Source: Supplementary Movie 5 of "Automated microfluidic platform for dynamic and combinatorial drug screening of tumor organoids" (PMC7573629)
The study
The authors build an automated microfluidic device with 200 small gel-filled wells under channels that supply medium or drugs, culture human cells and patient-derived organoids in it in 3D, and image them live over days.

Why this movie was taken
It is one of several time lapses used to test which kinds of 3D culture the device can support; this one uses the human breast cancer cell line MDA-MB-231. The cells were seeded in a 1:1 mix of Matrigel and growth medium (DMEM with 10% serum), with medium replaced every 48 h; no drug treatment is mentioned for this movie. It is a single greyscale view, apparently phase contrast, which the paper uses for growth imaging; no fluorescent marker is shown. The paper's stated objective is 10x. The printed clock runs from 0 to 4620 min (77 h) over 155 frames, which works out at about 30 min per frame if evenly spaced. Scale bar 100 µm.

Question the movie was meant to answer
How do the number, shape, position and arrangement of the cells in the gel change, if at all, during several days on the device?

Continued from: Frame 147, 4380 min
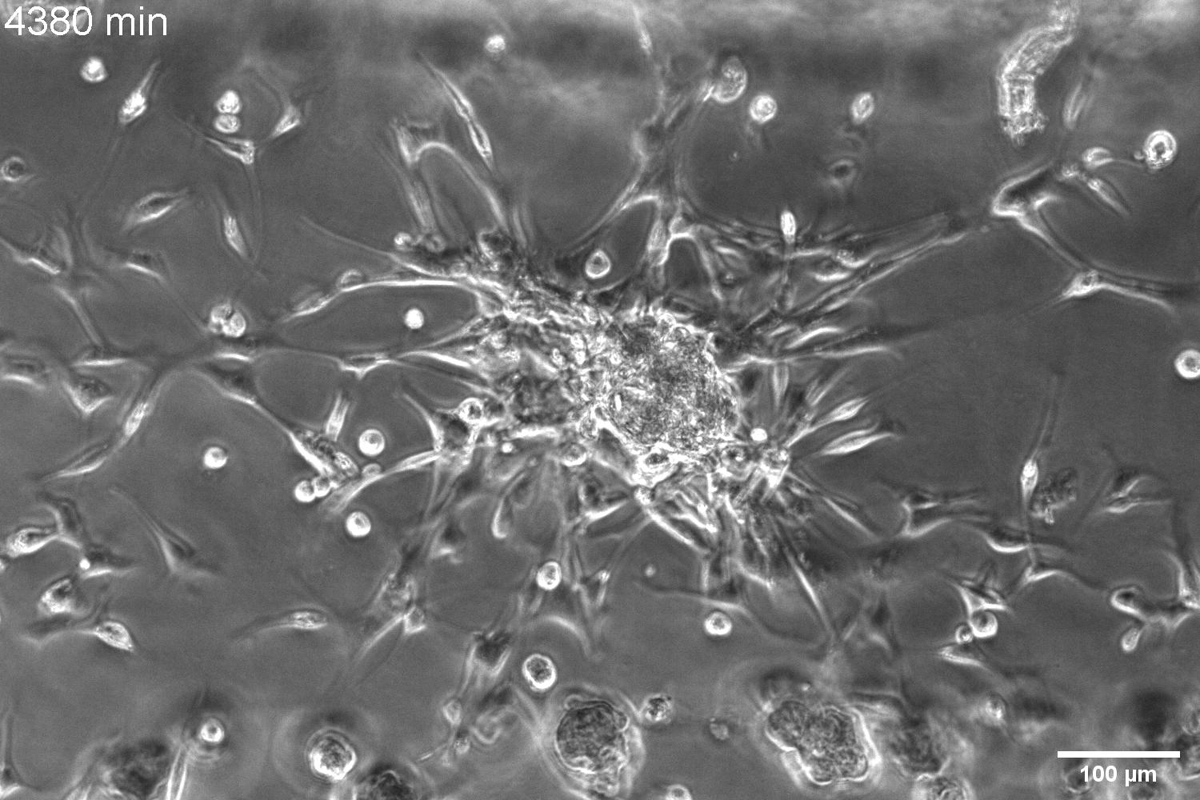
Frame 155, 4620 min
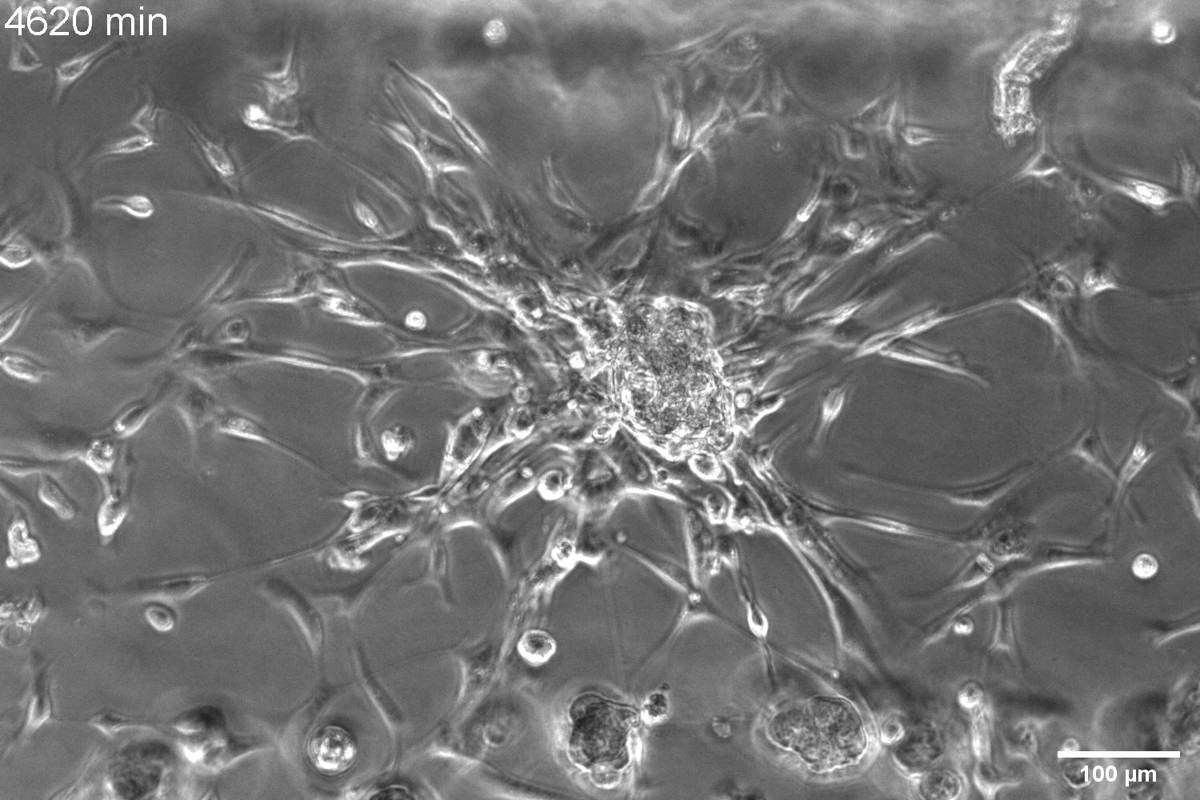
The MDA-MB-231 outgrowth ends the 77 h as a branched network, probably under tension, around a more exposed core, and its cells are dividing. At the left, a round cell at 4410 min is two touching cells at 4440 min. At the upper right, a cell that stays round from 4350 to 4410 min is two-lobed at 4440 min and two elongated cells at 4470 min. The upper-left doublet respreads as elongated cells over the same hour. Together these fit mitotic rounding, cytokinesis and respreading.

Cells on the core's left shoulder spread out along strands, mostly from 4500 min, leaving a dense body about 95 by 120 µm; focus may sharpen its edge. Below it, many short protrusions give way by 4590 to 4620 min to fewer, longer cords. Their smooth arcs around open spaces fit actomyosin pulling between adhesions, with cells probably bundling along shared matrix tracks. The right side regains reach toward the outer branched cells and granular body, so the loss at 4380 min was temporary.

Band clusters stay compact, though a spindle moves down onto the one below the core by about 4560 min. The culture therefore supports sustained dispersal, recovery and division, though the rate of proliferation remains unquantified.

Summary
MDA-MB-231 cells turn from rounded cells and loose clumps into a branched, migratory network. This fits actin protrusion, integrin grip and myosin pulling combined with weak cell-cell adhesion, as expected of a line that lacks E-cadherin (PMC6875428), though no molecule is labelled here. At 0 min the cells are round around a knobbly aggregate. The aggregate loosens by 600 min, and the left-edge clump sheds elongated cells from about 690 min. By 2400 min multicellular strands leave the central aggregate on several sides, while a few outlying cells join it, one of them bridged to it by processes at 1650 to 1680 min.

Around 3060 to 3090 min spread cells round up and strands collapse as the gel deforms, probably under a bubble seen at 3090 min. Some trains re-form by 3120 min, but sustained invasion returns only from about 3390 min, when the gel re-expands. Outgrowth is nearly radial by 4200 min. By 4620 min long cords and branched cells surround a smaller but persistent core. Individual arms extend, break and reconnect throughout, so coverage grows although single routes do not last.

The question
The movie answers this clearly for shape and arrangement, and partly for position and number. Many cells change from round (0 min) to spindle-shaped or multipolar (4200 min), and the culture changes from separate clumps to a radial, connected network (4620 min). Cells disperse into formerly empty gel, but field shifts, gel deformation and defocus before 2880 min (as at 2400 min) limit tracking. Many more cells are visible at 4200 and 4620 min than at 0 min. Division contributes: round cells become touching pairs and then spread cells at 2880 to 2940 min and again at 4410 to 4470 min, with further candidates at 4110 and 4320 to 4380 min. Its rate is unknown, because dispersal, arrival and refocusing also raise the visible number. Not every dumbbell is a division: the one at 3420 min is two existing cells that had contracted together and then separated. Most band clusters stay compact, and the one below the core grows modestly, from about 45 µm across at 900 min to about 55 by 65 µm at 4470 min.

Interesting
First, compact band clusters persist beside invasive cells. Local matrix, a flat boundary that favours crawling, or differences between cells could explain this; other MDA-MB-231 spheroids also invade differently at a substrate interface than in gel (PMC13768457). The contrast is clear, its cause unknown. Confocal stacks with labelled matrix, and reseeding each cell type, would test it.

Second, collapse and recovery accompany gel deformation. Cells may need matrix tension to stay spread and may reuse existing tracks. The reversal is certain, but causation is only moderately supported: rounding began by 3060 min, with a shared shift of about 10 µm but before the bubble was visible, and medium change or cooling remain possible. An earlier partial withdrawal at 2760 to 2850 min occurred without any visible deformation. Controlled compression, with bead-based strain imaging and separate temperature and medium controls, would separate these.

Third, the core outlasts three days of export. Its outline falls to about two-thirds of the starting aggregate by 2880 min and about half by 4200 min, then changes little. Loss of a loose rim, partial replacement by division or recruitment, and a stable, perhaps partly dead, interior could each contribute. I am fairly sure of the shrinkage in projection, but not of cell number. Nuclear tracking, EdU, a death marker and photoconverted core cells would measure its turnover.

